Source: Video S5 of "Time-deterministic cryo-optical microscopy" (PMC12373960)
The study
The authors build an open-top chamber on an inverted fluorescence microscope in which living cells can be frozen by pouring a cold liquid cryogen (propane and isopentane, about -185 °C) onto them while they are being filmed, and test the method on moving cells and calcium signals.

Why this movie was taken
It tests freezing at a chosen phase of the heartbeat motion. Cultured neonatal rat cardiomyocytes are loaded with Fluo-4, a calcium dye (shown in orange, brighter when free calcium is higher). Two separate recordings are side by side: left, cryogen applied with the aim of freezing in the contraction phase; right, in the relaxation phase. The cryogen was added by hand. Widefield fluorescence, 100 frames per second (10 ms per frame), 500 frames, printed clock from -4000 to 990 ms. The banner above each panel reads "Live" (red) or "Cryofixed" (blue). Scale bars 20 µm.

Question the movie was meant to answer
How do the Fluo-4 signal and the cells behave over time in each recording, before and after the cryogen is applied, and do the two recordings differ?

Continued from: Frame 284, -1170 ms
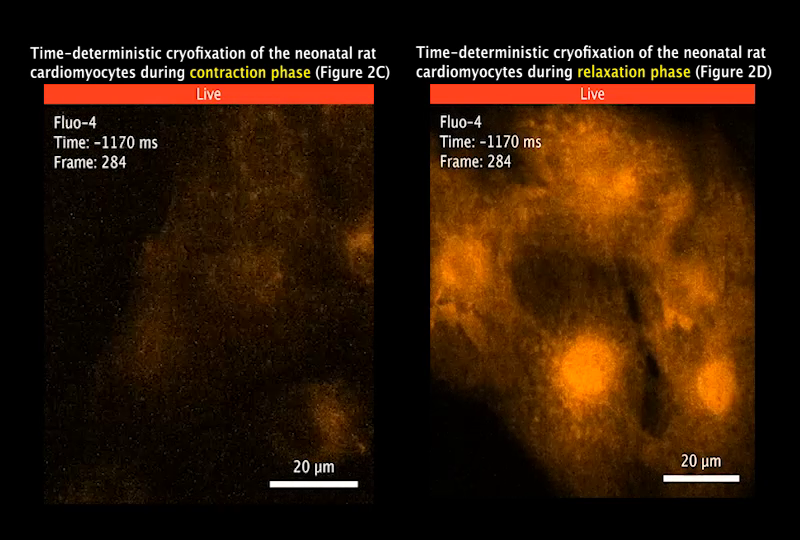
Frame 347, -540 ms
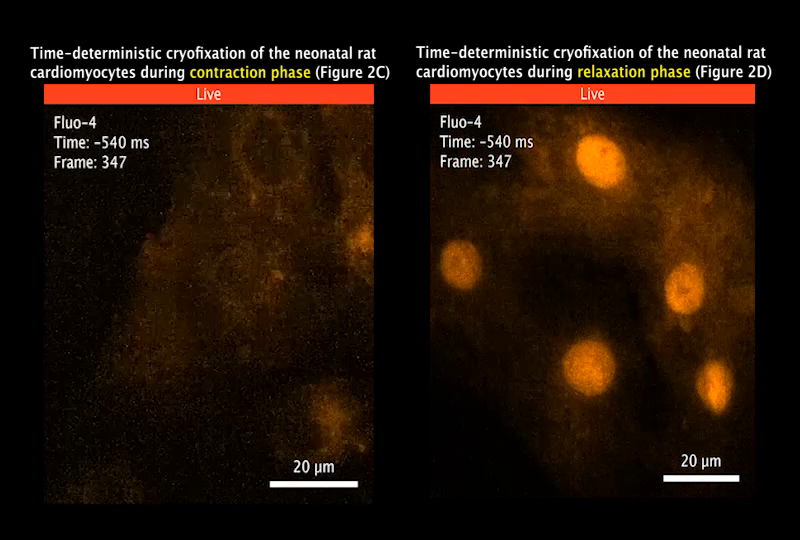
The relaxation culture completes its second calcium release and clears most of it, with the nuclei again outlasting the cytoplasm. All five nuclei have filled to bright discs by -1060 ms. Cytoplasmic Fluo-4 stays high to about -960 ms, then falls without a retreating front, and is nearly dark around the lower and left nuclei by -540 ms. It lingers in the cells above and to the right, so SERCA and sodium-calcium exchange probably clear calcium at different rates from cell to cell. The left nucleus dims first, then the lower one, as in the first decline; the lower one's early loading by the wave gave it no longer tail. Stable nuclear or cellular properties probably set this order.

The contraction culture has no beat, nearly 1.8 s after its last began, but its stores are no longer quiet. In the neighbour across the cleft, calcium rises locally at about -640 ms and spreads along the cell toward the bright right-edge spot over about 100 ms, roughly 100 µm/s, then fades from its origin. That speed fits a wave passed from store to store, and the main cell does not follow. A separate small spot flares below the main cell's central nucleus at about -590 ms and fades. The long pause may have let stores overfill.

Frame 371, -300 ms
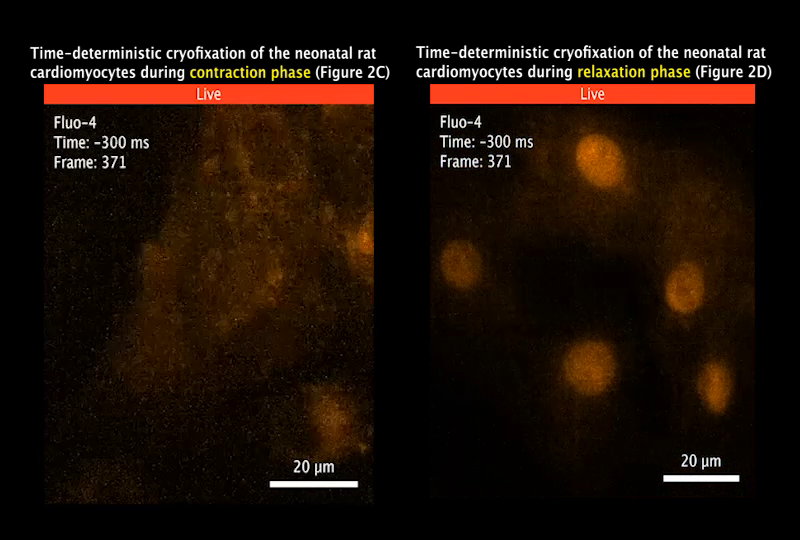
The main cell in the contraction recording is starting to release calcium again after a pause of about 2 s. A small Fluo-4 spot appears below its central nucleus at -350 ms, near the site that flared earlier, and from about -320 ms the cytoplasm is modestly brighter in patches, from a strip beside the upper nucleus down to the lower-left margin, hiding the upper nucleus's faint outline. The neighbour across the cleft does not join in. Because the release is local and confined to one cell, ryanodine receptors on refilled stores may be firing before a beat; the patchiness could also be the first moments of an action-potential transient, when release sites have fired but their calcium has not yet merged. The pause is close to two of the earlier 1.06 s intervals, so one beat may have been dropped. The nuclei have not filled and the margin has not shortened.

The relaxation culture nears diastole. The lingering calcium in the upper and right-hand cytoplasm is now mostly cleared, and all five nuclei dim steadily, the left one furthest. Their positions hold, so calcium is leaving without visible movement.

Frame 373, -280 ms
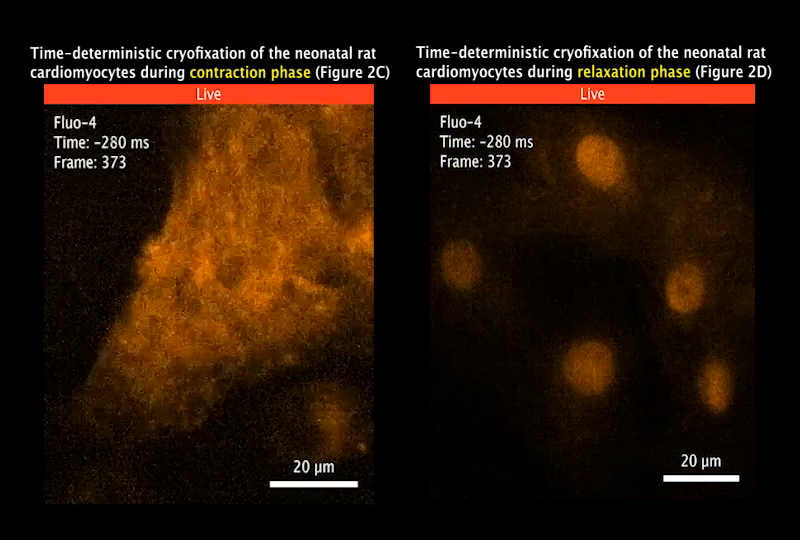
The main cell in the contraction recording commits to its third beat. Fluo-4 jumps across the cytoplasm at -290 ms and reaches the lower-left margin strongly by -280 ms, without a travelling front, and the neighbour across the cleft rises in the same frames. A shared action potential is therefore probably recruiting release sites throughout both cells. The patchy brightening just before it had built for about 30 ms in the main cell alone, so it looks like local release leading into the beat; it may have helped depolarize the cell through sodium-calcium exchange, but timing alone cannot show that. This beat starts about 2.0 s after the second, close to two 1.06 s cycles, which still fits one skipped beat.

Bright patches now border a dim rounded area near the central nucleus, perhaps nucleoplasm that has not yet filled while calcium rises around it. The lower-right cell again does not respond. The margin has not visibly shortened, as expected with force lagging.

The relaxation culture barely changes, its nuclei still draining into dim cytoplasm. With freezing about 280 ms away, the two cultures are again at opposite calcium phases.

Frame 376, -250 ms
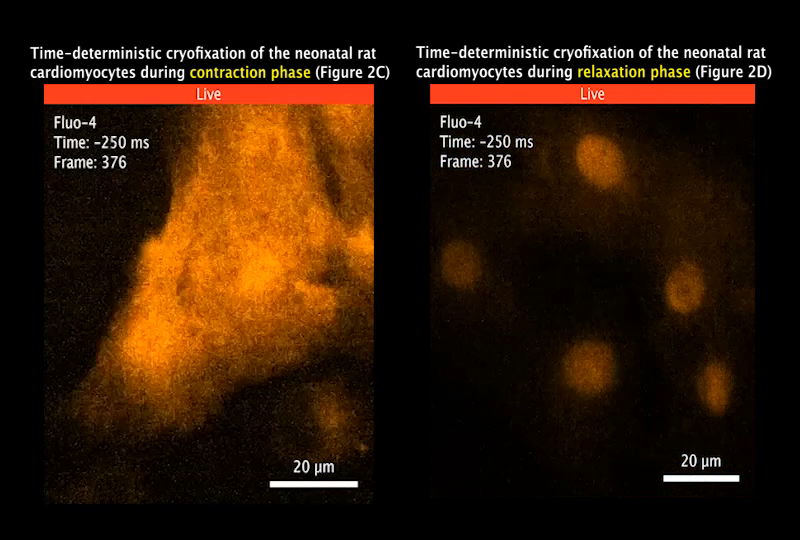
The main cell in the contraction recording keeps loading calcium, and its nuclei are again beginning to fill. Fluo-4 strengthens throughout the cytoplasm, while the lower-left nuclear region stands out by -260 ms and the central one becomes its brightest core by -250 ms, about 30-40 ms after the shared upstroke began. The delay between cytoplasm and nuclei is much the same as in the earlier beats, although the whole upstroke is slightly slower. The upper nucleus again does not stand out. Patchiness gives way to a smoother signal, as expected when calcium from separate release sites merges. The dim rounded area at -280 ms sat beside the bright core now emerging, so it may have been release-poor cytoplasm or only the nucleus's edge.

The margin has not yet moved inward. In the two earlier beats it was furthest in about 350-400 ms after calcium rose, so if mechanics repeat, freezing at time zero, about 290 ms into this beat, would catch late shortening close to its peak, with calcium already past its own.

The relaxation culture's nuclei drain slightly further, with no new release.

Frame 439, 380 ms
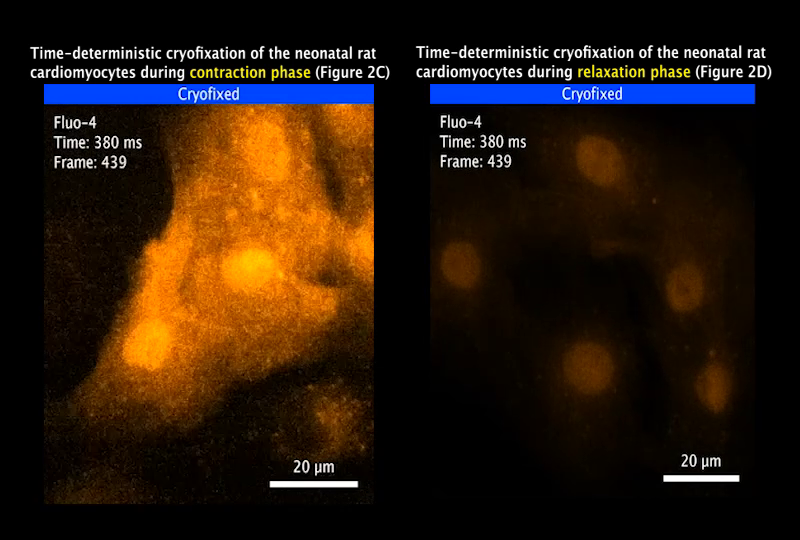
Freezing stops both calcium handling and shortening in the main cell of the contraction recording. After its three nuclei filled, its free margin crept inward about half a micrometre from -250 ms to time zero, while cytoplasmic calcium passed its peak and began to fall as in the second beat. Both then stop: the margin stays where it was, as far in as at the second beat's peak, and Fluo-4, after a slight rise over 100-200 ms, holds steady to 380 ms. By that time after the second beat began, the cytoplasm had almost emptied and the margin was moving back. Pumps, exchangers, diffusion and cross-bridges have therefore probably all been halted, about 290 ms into the beat and near peak shortening.

The relaxation culture is held at low cytoplasmic calcium, about 1.2 s after its beat began, its five nuclei still faintly loaded. At freezing four of them brighten slightly while the upper one dims for a further 80 ms or so, and then all hold steady. Cold may alter Fluo-4's brightness or calcium affinity, or focus may shift; a new release is unlikely without a cytoplasmic transient. No clear movement precedes its arrest. Sharp specks appear in both cultures and persist, perhaps dye in organelles revealed once motion stops, or freezing damage.

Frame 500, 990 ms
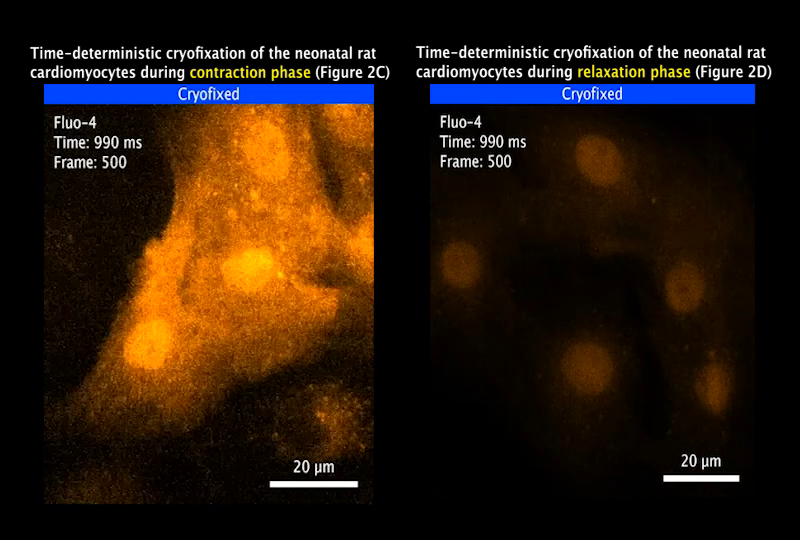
Both cultures stay arrested to the end of the movie, with no new release, clearance or movement over 610 ms. The main cell in the contraction recording is now about 1.3 s past the start of its third beat, yet its cytoplasm and all three nuclei remain calcium-loaded. Alive, it emptied its cytoplasm within about 700 ms of a beat's start and had nearly drained its nuclei by about 1.05 s. The bright nuclei also keep their edges against the dimmer cytoplasm, so diffusion through the pores has probably stopped along with SERCA and sodium-calcium exchange. Its free margin stays drawn in, unmoved to within a tenth of a micrometre, whereas in the living beats it had returned to rest by about 750 ms, so the contractile machinery is held too.

In the relaxation culture, the faint nuclei barely change. The absence of a beat proves little there, since its next was not due until about 1600 ms if the 2.8 s interval held; the nuclei's failure to keep draining is the better evidence.

The recordings thus end holding a shortened cell with high calcium and a quiet culture with low calcium. Fluo-4 after freezing may not report concentration exactly, and sarcomeres are not resolved, so the mechanical state rests on the cell margin alone.

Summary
Neonatal cardiomyocytes beat by releasing calcium after an action potential, then clearing it, probably through SERCA and sodium-calcium exchange. In the contraction recording, Fluo-4 showed calcium falling at first, then transients starting near -3390, -2330 and -290 ms. The relaxation culture was already rising at -4000 ms and fired again near -1210 ms, after a slow local wave around one nucleus from about -1480 ms. Each transient brightened the cytoplasm within tens of milliseconds, as expected for electrically triggered release, and faded over hundreds. Nuclei stayed bright after the cytoplasm dimmed (-3020, -1890 and -540 ms), as in neonatal mouse myocytes, where passive exchange through nuclear pores is the proposed reason (PMC4405540). In the contraction recording the main cell's free margin moved inward by about half a micrometre or slightly more on every beat, furthest about 350-400 ms after calcium rose in the two completed beats, and returned as calcium cleared. After cryogen at time zero the falling calcium and the moving margin both stopped, and after small changes over the first 100-200 ms both patterns held to 990 ms: high calcium in a shortened cell, and low cytoplasmic calcium with faintly loaded nuclei in the other culture.

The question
Largely answered for calcium, partly for mechanics. Both cultures cycled while alive, were usually out of phase, and stopped changing after freezing. The contraction culture was caught about 290 ms into its third transient, just past peak calcium and near peak shortening, and still held both at 990 ms, whereas living beats had cleared the cytoplasm and regained resting length by about 750 ms. The relaxation culture was caught about 1.2 s after its beat began, late in clearance, and its nuclei stopped draining (380 to 990 ms). It showed no clear shortening on any beat, so its mechanical relaxation is inferred from calcium. Sarcomeres are unresolved. The blur at about -3230 to -3050 ms affected the whole field, including a cell without transients, and is not contraction. One freeze per condition cannot establish how reliably a hand-poured cryogen hits a chosen phase. Cold may also change Fluo-4 brightness.

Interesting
1. Nuclei differ repeatably. In the contraction recording the upper nucleus filled last and dimmed first on successive beats, suggesting stable differences in thickness, pore exchange or nearby release. The order is well supported, the cause is not. Nucleus-targeted calcium sensors with confocal imaging of nuclear shape could test it.

2. Local releases crowded the long pauses. The relaxation culture showed isolated flares near -2820, -2290, -2070 and -1870 ms, then a wave at about 50 µm/s that stalled around the lower nucleus before the beat near -1210 ms. In the contraction culture a wave crossed part of the neighbour from -640 ms, about 350 ms before the next beat, and patchy release in the main cell led directly into it. Such release could depolarize cells through sodium-calcium exchange, but two cases cannot show that it triggered the beats. Voltage imaging over a wider field, with ryanodine receptor or exchanger block, could separate these.

3. Rhythm was irregular. The contraction culture's intervals were about 1.06 and 2.0 s, which could mean a skipped beat from failed conduction or pacemaking. Three beats make this tentative. Longer voltage and calcium recordings, with pacing or gap-junction block, and without dye or excitation light as a control for phototoxicity, could test it.

